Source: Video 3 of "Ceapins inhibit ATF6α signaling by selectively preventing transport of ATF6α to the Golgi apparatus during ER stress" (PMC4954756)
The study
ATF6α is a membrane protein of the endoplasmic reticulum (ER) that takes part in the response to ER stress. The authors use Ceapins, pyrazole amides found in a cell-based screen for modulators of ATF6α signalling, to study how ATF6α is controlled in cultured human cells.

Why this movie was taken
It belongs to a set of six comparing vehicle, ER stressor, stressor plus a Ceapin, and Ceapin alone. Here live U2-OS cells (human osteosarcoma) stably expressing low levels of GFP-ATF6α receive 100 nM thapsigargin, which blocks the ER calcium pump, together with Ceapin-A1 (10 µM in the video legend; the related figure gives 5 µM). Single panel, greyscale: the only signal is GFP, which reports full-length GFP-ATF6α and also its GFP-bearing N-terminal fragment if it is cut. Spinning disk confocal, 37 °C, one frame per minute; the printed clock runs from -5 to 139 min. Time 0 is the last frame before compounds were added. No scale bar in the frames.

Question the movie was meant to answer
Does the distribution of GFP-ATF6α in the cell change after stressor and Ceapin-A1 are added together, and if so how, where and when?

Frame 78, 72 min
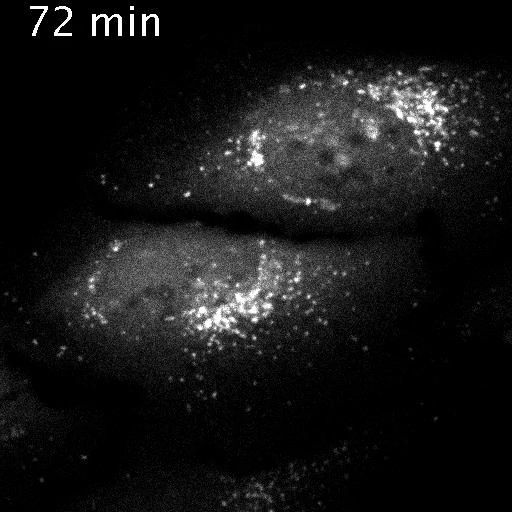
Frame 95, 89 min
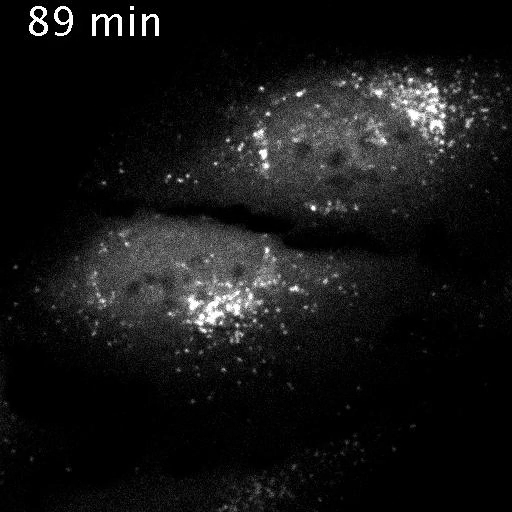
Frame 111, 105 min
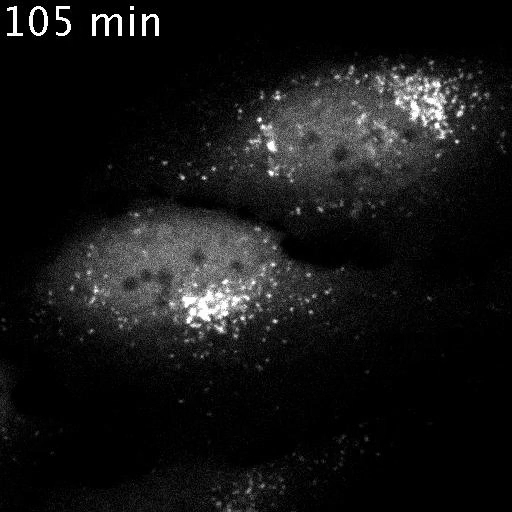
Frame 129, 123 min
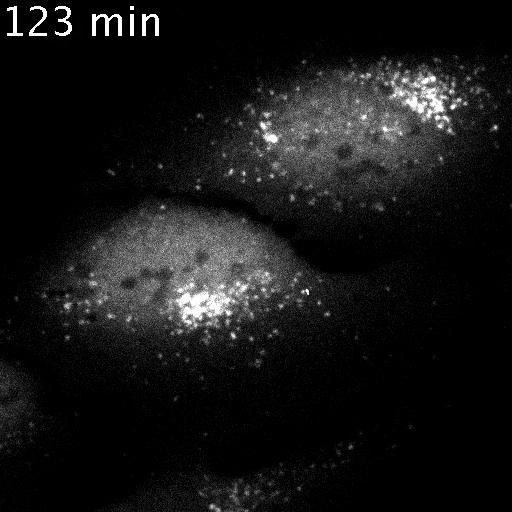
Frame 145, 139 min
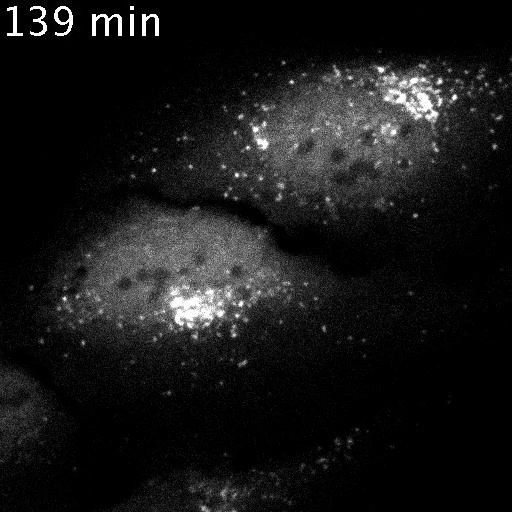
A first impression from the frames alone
Late, nucleolus-sparing nuclear GFP rise in the lower cell although most bright ATF6α stays trapped. Seen: lower nucleoplasm becomes clearly brighter than its surrounding cytoplasm from about 60-100 min and stays so, while the upper nucleus, in the initially brighter cell, rises less. The juxtanuclear foci do not visibly empty. Inference: a slow supply of cleaved fragment, from basal cleavage or newly made ATF6α escaping capture, could accumulate in the nucleus. Cell thickening, expression change or focal drift remain possible, and a similar rise with Ceapin-A1 alone (per the notes) weakens a stress-specific reading.

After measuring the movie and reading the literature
Nuclear glow rises late despite the trapping drug
In cells given a stressor and a drug that traps the stress sensor ATF6α in dots, one of two well-framed nuclei slowly brightens from about an hour on while its nucleoli stay darker; the paper prints this very cell and calls the drug's block partial, and what causes the glow is not tested by the movie.

The deciding tests are missing: no uncleavable ATF6α, S1P inhibitor, long cycloheximide run, inert nuclear marker or z-stack. The controls that exist do not make the effect specific.

ATF6α normally leaves the ER under stress and is cut in the Golgi, and its fragment enters the nucleus. Ceapins hold it in foci. The question is whether GFP nevertheless builds up late in the lower nucleus.

It does, strongly in 1 of 2 well-framed cells. The lower nucleus stays at 61-63 grey levels for about 50 min, then reaches 109 (x1.73); the upper stays near 60 to about 100 min and ends at 82 (x1.28), with some measuring positions giving no rise. Lasting onset is 60 and 103 min. In the lower cell nucleoplasm gains 24-27 levels where nucleolar cores gain 1-8, and nucleolar spacing does not shrink, so haze is not the main cause there. In the upper cell cores rise too, and focus may matter. The foci cluster does not visibly empty, but it is clipped.

Other movies cut both ways. Nuclei rise at least 1.7-fold in 3 of 3 cells with Ceapin-A1 alone, in a field that brightens overall by 1.46; in 0 of 3 with Tg + Ceapin-A7; in 0 of 3 with Tg alone; and in 1 of 2 with vehicle, also sparing nucleoli. The nucleus/cytoplasm ratio is flat in both vehicle cells, which favours true redistribution in the main movie, but it rises in 3 of 3 A7 cells whose nuclei hardly brighten. The stress-specific reading therefore fails, as the first reader feared.

The best account, at about 55%, is an ordinary one: Ceapin-A1 blocks incompletely and cleaved fragment leaks through. That is inferred. It rests mostly on the authors. Fig 1K prints this cell at 90 min and calls A1's block partial; Fig 5B keeps a faint fragment band at 5-25 µM; the companion paper found 35 ± 18% inhibition at 6.6 µM. On the other side, Fig 1-S2D shows no clear rise at 121 min. Fig 3O, fixed after 2.4 h, cannot decide because its fixation does not suit nuclear imaging. Nor does potency settle A1 against A7: the video legends put both near twice their IC50.

The proposed source, basal cleavage or newly made ATF6α, is untested; the cycloheximide movie lasts 31 min.

What was seen is a real late nuclear rise in one cell, weaker in its neighbour. Its cause is open. Partial escape is already in the paper, and two onset times are too few to be news.

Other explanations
1. Stress-independent supply (basal cleavage or newly made ATF6α): about 20%, untested. For: A1 alone, 3 of 3 nuclei brighten; 1 of 2 vehicle nuclei too. Against: paper's washout cells without stressor show none at 85 min, though A1 was absent by then. It shares the leak mechanism and cannot be separated from it here.
2. Cell contraction, thickening or focus: about 15% as the main cause, probably contributing. For: retraction, footprint about -10%, upper-cell cores brighten with nucleoplasm, A1_right contracts. Against in the lower cell: cores gain only 1-8 of 24-27 levels; spacing steady.
3. Field-wide or expression change in GFP: about 7%. For: Video 1 and 5 fields brighten (x1.8 from f24-32; x1.46). Against: main field 21 to 24 and upper nucleus flat to about 100 min.
4. Emptying of foci into the nucleus: about 3%; foci are clipped, so a small loss cannot be excluded.
5. Glow of the juxtanuclear cluster: <5% as main cause, may lift nearby nucleolar cores slightly.

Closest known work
Nearest: PMC4954757 (companion, Gallagher et al. 2016; passages opened): same line, Tg and Ceapin-A1, per-cell nuclear:ER ratios fixed at 5 h; A1 at 6.6 µM, below that stock's IC50, inhibited translocation by only 35 ± 18%. Same: incomplete block. Differs: no live time course.
PMC4954756 (source; opened): partial block in the Fig 1K legend, same cell shown.
PMC6588346 (Torres et al. 2019; passages opened): Ceapins tether ATF6α to peroxisomal ABCD3; explains foci; no late nuclear rise in the passages read.
PMC8944254: abstract snippet only, not opened; no bearing on the leak.
Left as new: only the timing (60 v 103 min) in two cells, too few for a claim.

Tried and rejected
Haze as the whole cause in the lower cell: rejected by nucleolus tracking, but not rejected in the upper cell. Nucleolar sparing as proof of cleaved fragment: dropped, since the vehicle nucleus shows it too (surround 64 to 100, core 44 to 59; 46 to 82, 30 to 50). N/C as a specific readout: dropped, since A7 cells rise too. 'A7 is stronger, so it leaks less': weakened by the matched doses in the video legends. Automatic ring ratio: failed its vehicle control (0.98 to 4.96 where the hand site is flat). Cycloheximide movie: too short. Some nucleolus tracks hop (Video 5 'a' and 'b' merge; lower 'R' at frame 73 is lit by foci). Video 2 has focus or display jumps near frames 20 and 107.

